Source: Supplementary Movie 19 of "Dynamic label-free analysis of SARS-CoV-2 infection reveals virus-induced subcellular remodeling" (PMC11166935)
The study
The authors use label-free holotomographic microscopy, which maps refractive index, with machine-learning segmentation to follow organelles in living human U2OS cells under SARS-CoV-2 infection and in uninfected controls.

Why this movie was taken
It is one of three movies of the virus-free fusion control. Cells express Syncytin-1, a fusogenic placental protein (doxycycline-inducible in the methods; the caption says U2OS-ACE2 cells); no virus is present. The frame label "U2OS S" presumably means Syncytin-1. Right: refractive index signal in grey, brighter for higher index, a maximum projection from -2 to +6 µm around focus. Left: the same field with computed masks: nuclei cyan, nucleoli magenta, mitochondria red, lipid droplets green; white lines are presumably the cell or syncytium outlines. The colours are software predictions, not dyes, and may contain errors. One image every 12 min; the printed clock runs from 00h00 to 35h12. What clock zero means relative to induction is not stated. Scale bar 20 µm.

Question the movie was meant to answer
How do cell outlines, nuclei, nucleoli, mitochondria and lipid droplets behave over time in Syncytin-1-expressing cells without virus?

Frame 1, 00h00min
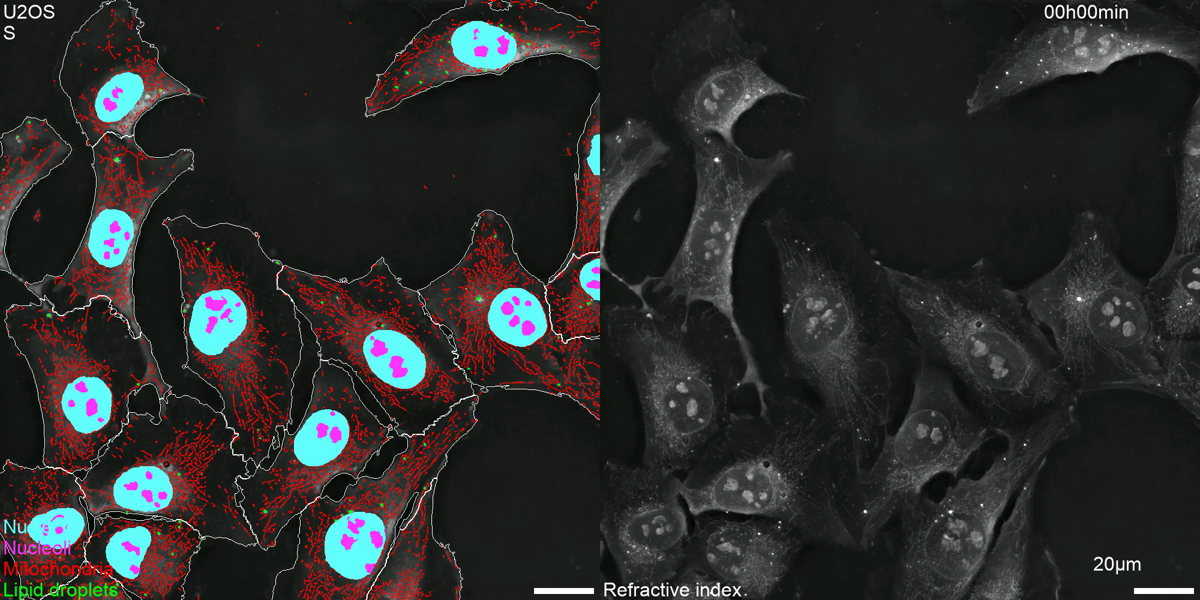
These are human U2OS osteosarcoma cells made to express Syncytin-1, a retrovirus-derived envelope protein that normally fuses placental trophoblasts. From other work, Syncytin-1 on one cell binds the amino-acid transporter ASCT2 on a neighbour, then refolds and pulls the two plasma membranes together until they merge. Fusion therefore needs touching cells, and it pools their cytoplasm, nuclei and organelles into a syncytium. Without virus, the experiment asks which organelle changes follow from fusion alone. Contrast comes from refractive index, which mainly tracks local dry mass, so protein- and RNA-rich nucleoli and dense lipid droplets stand out without dyes.

At clock zero the cells still look separate: each outlined cell whose nucleus is in view has a single oval nucleus, so no syncytium is evident, although Syncytin-1 may already be at the surface. The nuclei hold several compact nucleoli, as expected of cells actively making ribosomes. Mitochondria form threads and short rods, dense around the nucleus and radiating toward the periphery, probably along microtubules. Lipid droplets are few and small, suggesting little stored neutral lipid. The cells are spread, and several in the lower group abut along long borders, where fusion could begin; the cell beside the open space above has no visible partner yet.

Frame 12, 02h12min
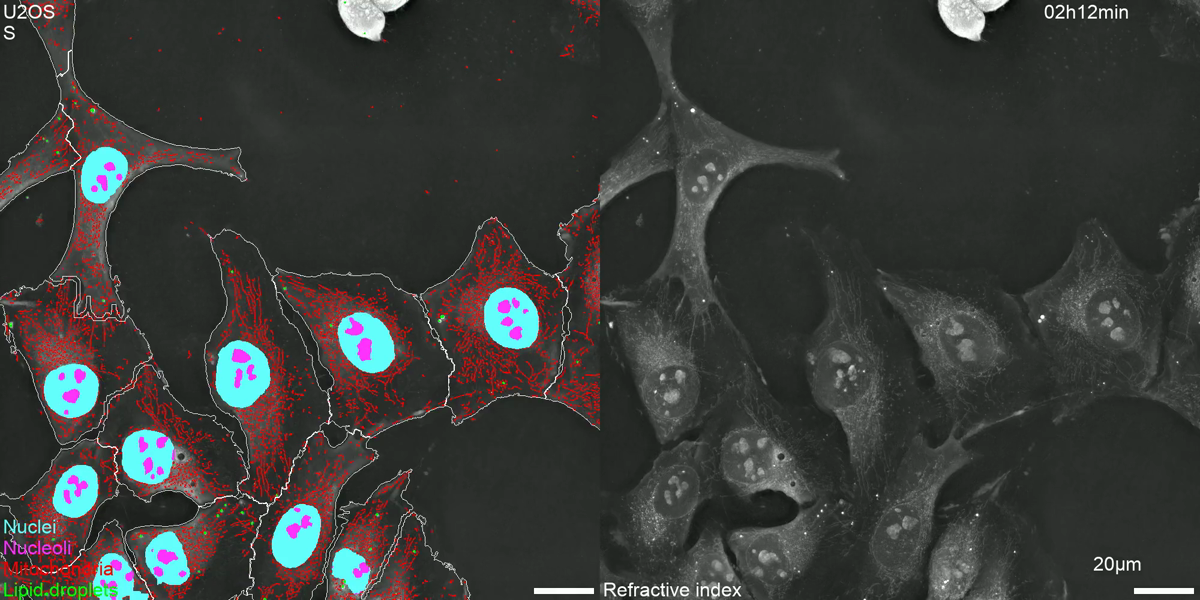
The cells are still moving and cycling as individuals, with no convincing fusion. Each outlined cell whose nucleus is visible still has one nucleus, and touching neighbours keep distinct cytoplasm, so contact alone has not been enough; probably too little active Syncytin-1 is at the surface.

The large cell in the lower group balls up by about 01h12, its refractive index rising as it thickens, and by 02h12 a smaller, flatter cell with a nucleus lies there. This suggests mitosis and one respreading daughter, but the division is not seen and any sister could be outside the field. Its neighbour stretches thin, then broadens again. In the open space above, the spread cell gives way to a dense round body by 01h48 and a paired one by 02h12, probably a division, though a drifting rounded cell could look similar.

The central cell withdraws one flank and narrows, its mitochondria aligning lengthwise, probably along reoriented microtubules. Nucleoli stay compact and lipid droplets sparse.

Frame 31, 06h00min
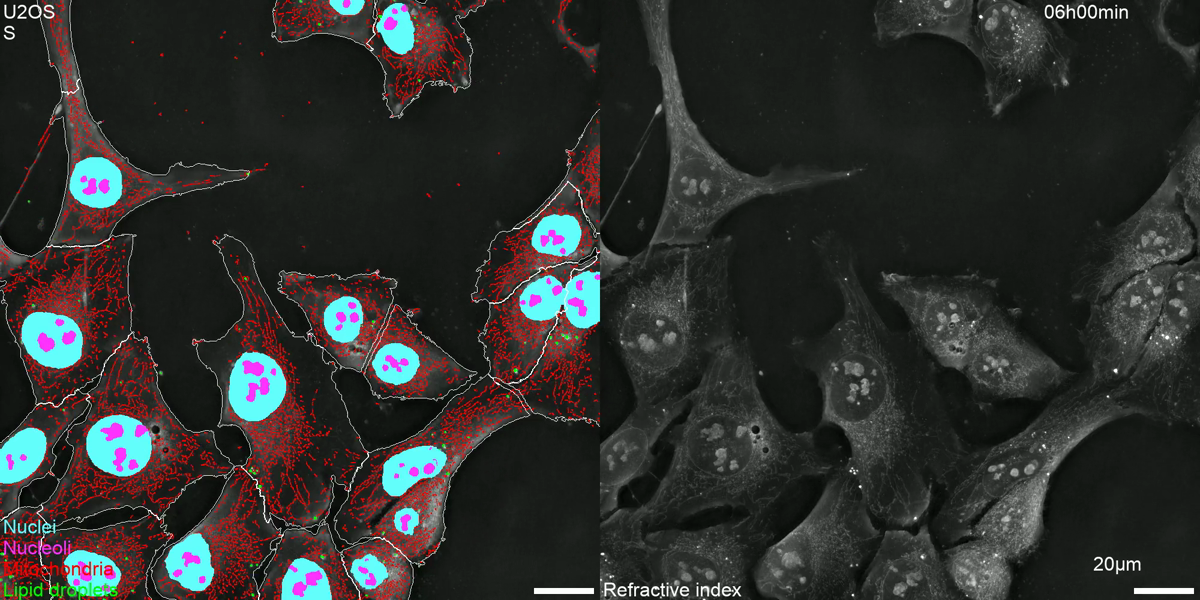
The cells are proliferating rather than fusing. The two spread neighbours at the right of the group divide in turn: one is a dense ball by 04h00 and two flattening daughters by 04h48, when the other has rounded, with a band across it that is probably the metaphase plate. The second is a cleaved pair by 05h00, and by 06h00 a border separates its daughters, each with one nucleus. Rounding is probably driven by cortical actomyosin tension and osmotic swelling as adhesions release. Nucleoli, which normally disassemble in mitosis, are compact again in the daughters, so ribosome production is probably restarting.

The pair in the open space has spread into two nucleated cells, strengthening the earlier mitosis reading.

Below, a third cell is a dense ball by 05h12 and a cleaved pair by 05h36. At 06h00 one outline encloses two unequal nuclei, but one of them belongs to a denser cell body, probably a respreading daughter, lying against the elongated cell there, so this is more likely a segmentation merge than a syncytium. Lipid droplets remain sparse.

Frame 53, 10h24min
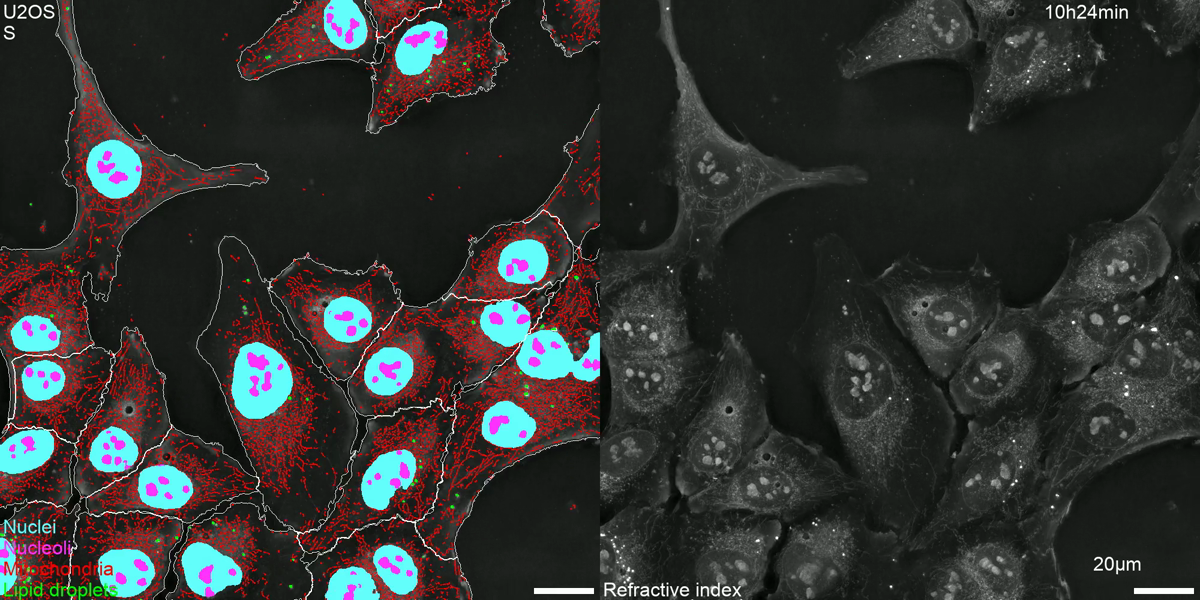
Division still dominates, but a first fusion may be starting. Two more cells at the left of the group divide: the one with vacuoles beside its nucleus is a dense ball by 08h12 and two flattening daughters by 09h00, when its neighbour is already a joined, dumbbell-shaped pair. Both pairs respread by 09h36, each daughter with one nucleus and compact nucleoli, so growth continues despite Syncytin-1 expression.

At the right, the cells close into a continuous sheet, giving Syncytin-1 more contact to act across. The elongated cell there shares one outline with its upper neighbour, with no visible cleft between them, and between 09h36 and 10h24 its nucleus travels about 25 µm toward that neighbour's nuclei. Roughly 0.5 µm/min along one axis suits nuclear gathering in shared cytoplasm, so this may be an early syncytium. Overlapping thin edges and ordinary migration remain possible; lasting cytoplasmic continuity would decide.

Another outline beside it encloses several nuclei at 09h00, but the lowest cell is separately bounded again by 10h24, which true fusion would not allow. Mitochondria remain threadlike and lipid droplets sparse.

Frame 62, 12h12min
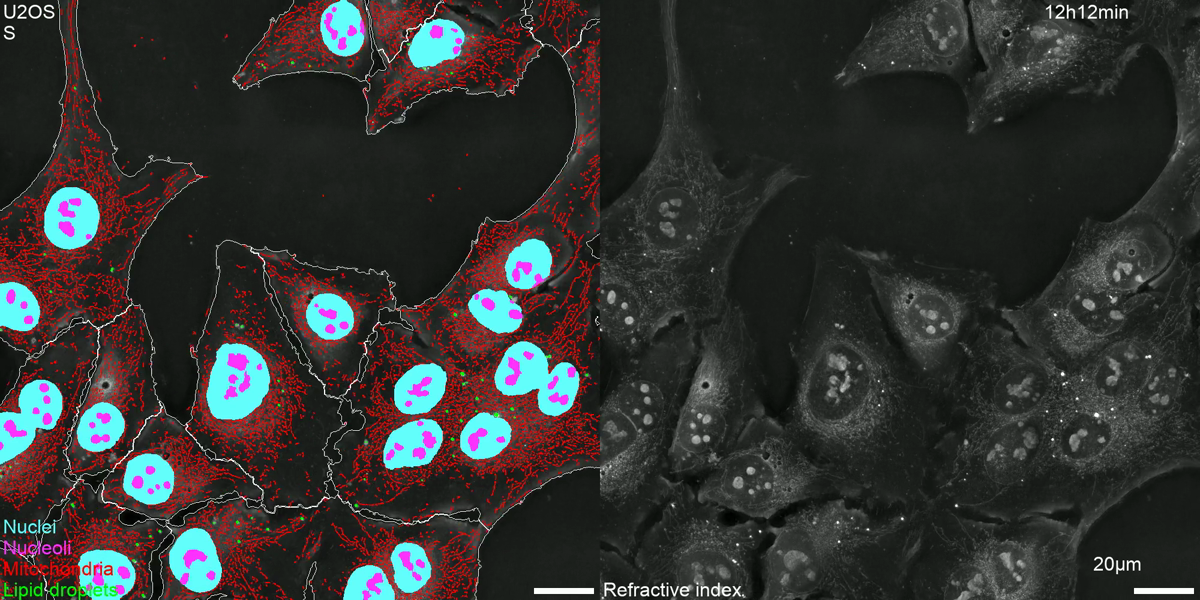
Syncytin-1-driven fusion is now probably under way. At the right, the crowded nuclei seen at 10h24 now look like an early syncytium. The dense, rounded cell beside them keeps its rim until about 11h12. By 11h36 it has flattened and its border is gone, as expected if its contents drain into a shared cytoplasm. By 12h12 five nuclei ring a common area holding dense granules and some lipid droplets, with mitochondria running between them. The outline adds two upper nuclei, but creases there leave their fusion uncertain.

At the left, two neighbours lose their border by 10h48 and their nuclei meet by 11h00, suggesting a second fusion. The tense, spread cell above thins abruptly between 11h36 and 12h00 while its mitochondria spread into the adjoining cell's territory, probably a third.

The cells between these groups stay separate, so fusion is patchy, perhaps reflecting uneven Syncytin-1 levels. Nucleoli remain compact and mitochondria threadlike, so merging has not visibly disrupted either.

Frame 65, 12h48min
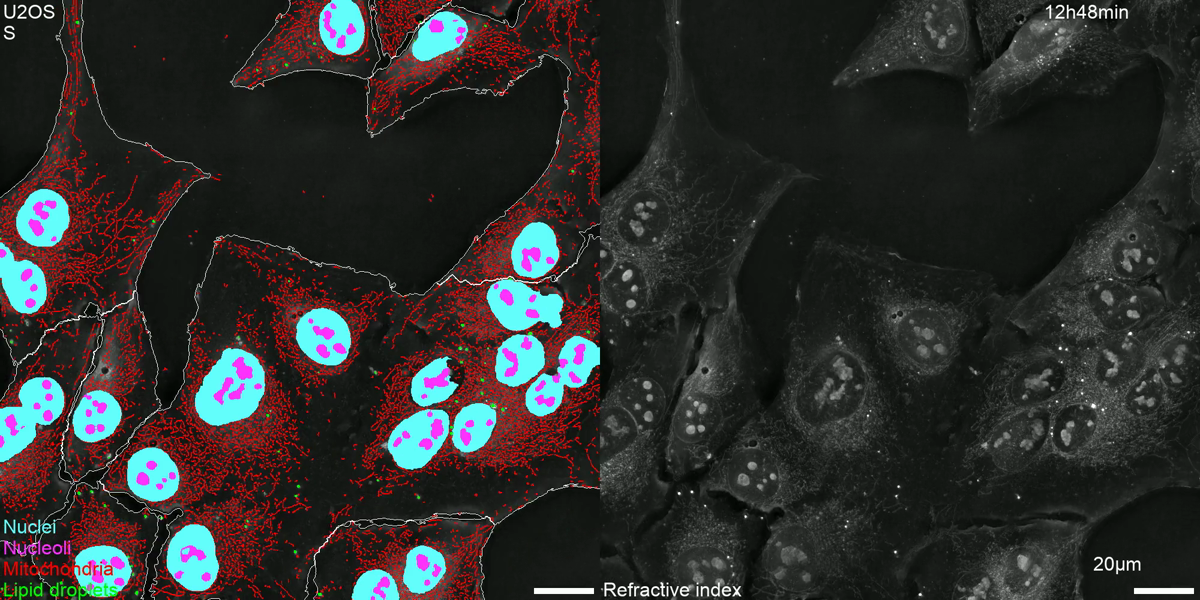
Fusion now spreads into the middle of the group, which was still separate at 12h12. The dark cleft between the large-nucleus cell and its triangular neighbour is visible at 12h24 and gone by 12h36, leaving one taut free edge across both. Their border with the right-hand syncytium is also lost by 12h36. The compact cell below keeps its outline until then, but by 12h48 it has flattened and mitochondria fill the area between its nucleus and the large one. Loss of clefts, flattening and mingling organelles together favour true fusion over a segmentation error. Probably small pores widen once Syncytin-1 has joined the membranes, and cortical tension then pulls the combined edge straight.

The outline also takes in cells at the bottom, but part of a cleft persists there, so that merger is uncertain, as is the uppermost nucleus at the right, whose border comes and goes. The slender vacuole-bearing cell still stands apart behind its cleft. Another nucleus enters from the right edge and joins the crowded ones. Nucleoli stay compact.

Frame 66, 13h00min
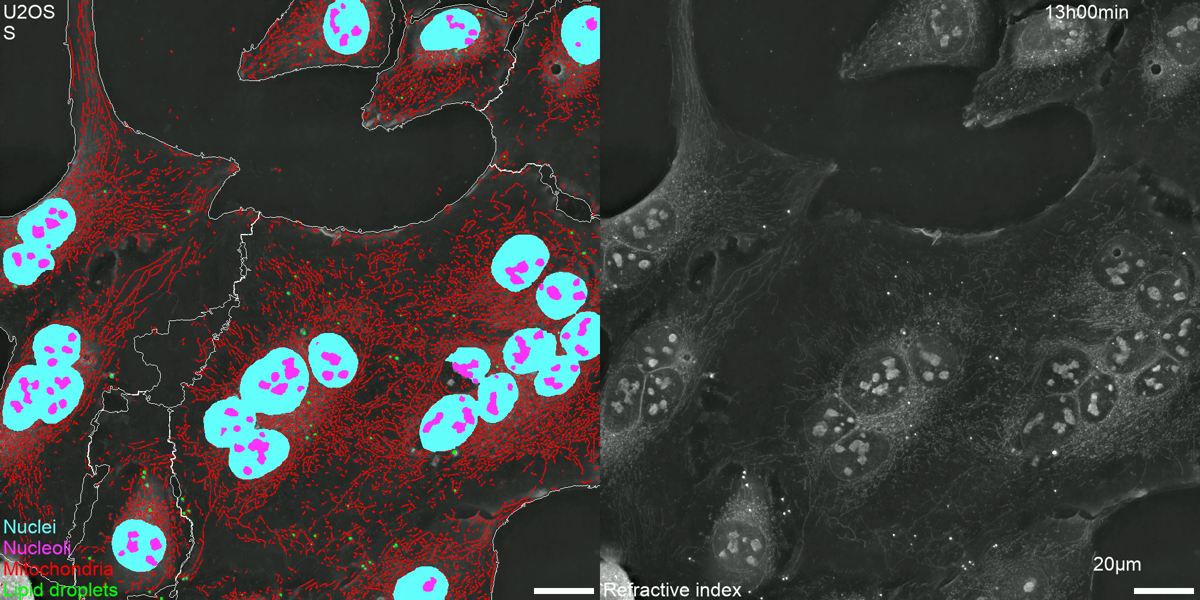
Fusion and nuclear gathering have gone much further in this image than in the last, probably over a longer time than the 12 min on the clock. Nearly every nucleus and organelle has moved at once, far more than in any other step, and the study's two other Syncytin-1 fields jump at the same image. Recording was therefore probably interrupted, by the pace of change elsewhere for a few hours, so neither the speed nor the order of these changes can be read.

At the left, the slender vacuole-bearing cell has lost its cleft, and its nucleus lies against its neighbours' pair, the vacuole beside it. The border with the spread cells above is also gone, leaving a small hole, and long, aligned mitochondria reach into the bridged area, so Syncytin-1 fusion there is likely.

In the middle, four nuclei now sit together, one apparently from the cell below, making that uncertain merger likely real. In other syncytia, dynein pulls nuclei along microtubules; here, contraction of the shared cortex probably helps. The nuclei touch but keep separate envelopes and compact nucleoli.

The uppermost right-hand nucleus, marked by a vacuole, now appears to share the syncytium. The left and central syncytia have closed the gap between them beneath one taut free edge. The drawn border follows no clear cleft, so their fusion is likely but unproven. The lower-left cell still stands apart.

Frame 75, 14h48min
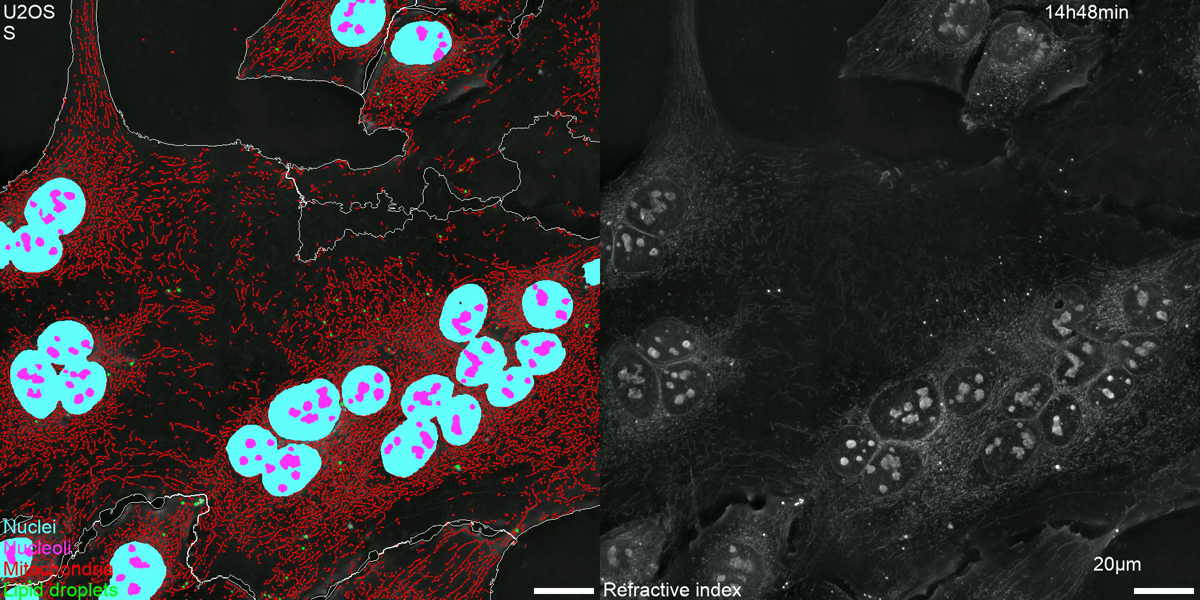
The left and central syncytia now behave as one cell, strengthening the earlier suspicion that they had fused. The border between them is lost by 13h36 and does not return, the holes near it close, and mitochondria occupy the bridge. The long, aligned mitochondria there give way to shorter, scattered ones by 14h48, perhaps as tension across the bridge relaxes.

Nuclear gathering can now be followed step by step. The central four and right-hand eight nuclei draw together, closing the gap between the groups from roughly 45 to 20 µm in under two hours and forming an oblique row. Mitochondria crowd around this row and thin out elsewhere, suggesting that nuclei and mitochondria share inward transport, probably dynein along merged microtubule arrays, though cortical contraction could contribute. The left-hand nuclei remain apart.

The syncytium's upper edge advances into the open space. The two upper cells stay single-nucleated, and a cleft still isolates the lower-left cell, so fusion remains incomplete. Nucleoli remain compact and lipid droplets sparse.

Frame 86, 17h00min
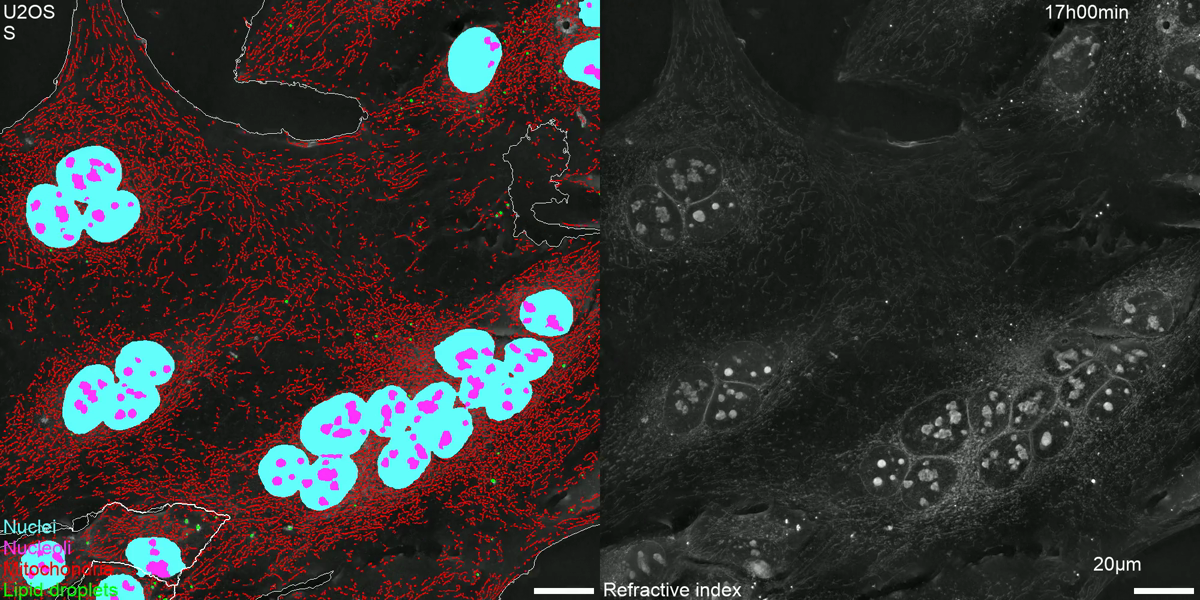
The upper cells now probably fuse with one another, and whether they join the syncytium below stays open. Dark clefts between them at 16h12 narrow and are largely gone by 17h00, leaving mitochondria-filled sheets around the shrinking open space. The drawn border with the main syncytium is present at 16h36 but missing at 16h48 and 17h00, and ragged holes remain along part of it. A missing line alone could be a segmentation gap, so that fusion is unproven.

Nuclear gathering continues: the central and right-hand groups close their gap by about 15h36, making a packed row of twelve that then hardly moves. A thin cleft lies between the end nucleus and the rest from about 15h12, so that nucleus may belong to a separate cell and only eleven may share cytoplasm. The lower-left trio shifts roughly 15-20 µm toward the row and lines up along its direction of travel, with mitochondria forming a band ahead of it. This suggests pulling along aligned microtubules, though cortical flow could also carry it. The nuclei keep separate envelopes.

A cell at the bottom left, still apart, divides: it is a dense ball at 15h36, a pair at 16h00, and flattened daughters by 17h00. So unfused cells can still cycle; whether either daughter has joined the syncytium is unclear.

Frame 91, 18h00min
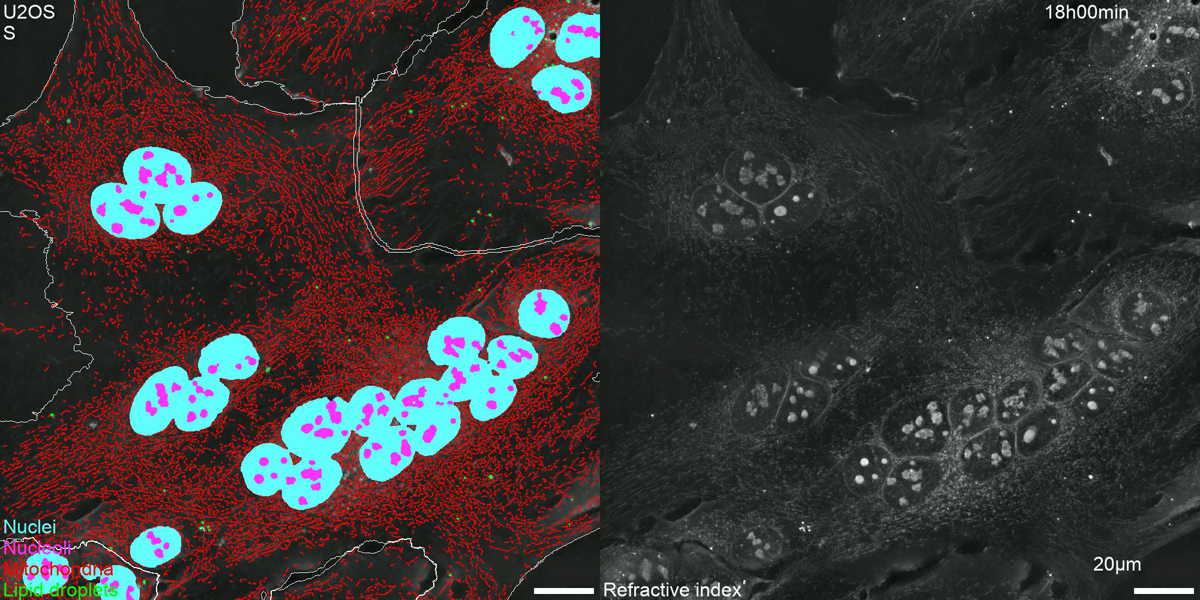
The syncytium is now drawing its left-hand nuclei inward. Both trios travel roughly 25 µm toward the long row in an hour, while the row slips back only slightly. In the lower trio the leading nucleus pulls ahead of its partners, favouring traction on individual nuclei, probably dynein on microtubules. Yet both trios advance together and mitochondria thin out behind them, so cortical flow may carry the cytoplasm too. The outline growing in from the left encloses this organelle-poor zone; whether the membrane there is retracting or just very thin is unclear.

The upper cells stay apart from the main syncytium: a border is drawn from 17h12 and persists, with clefts along its lower side. Behind it three nuclei gather within one outline, probably a separate syncytium.

At the lower left, one recently divided cell's nucleus loses its drawn border by about 17h36. Its cell edge is faint rather than clearly merged, so thin, overlapping cytoplasm could look the same and fusion is unproven. Its neighbours remain outlined. Nucleoli stay compact.

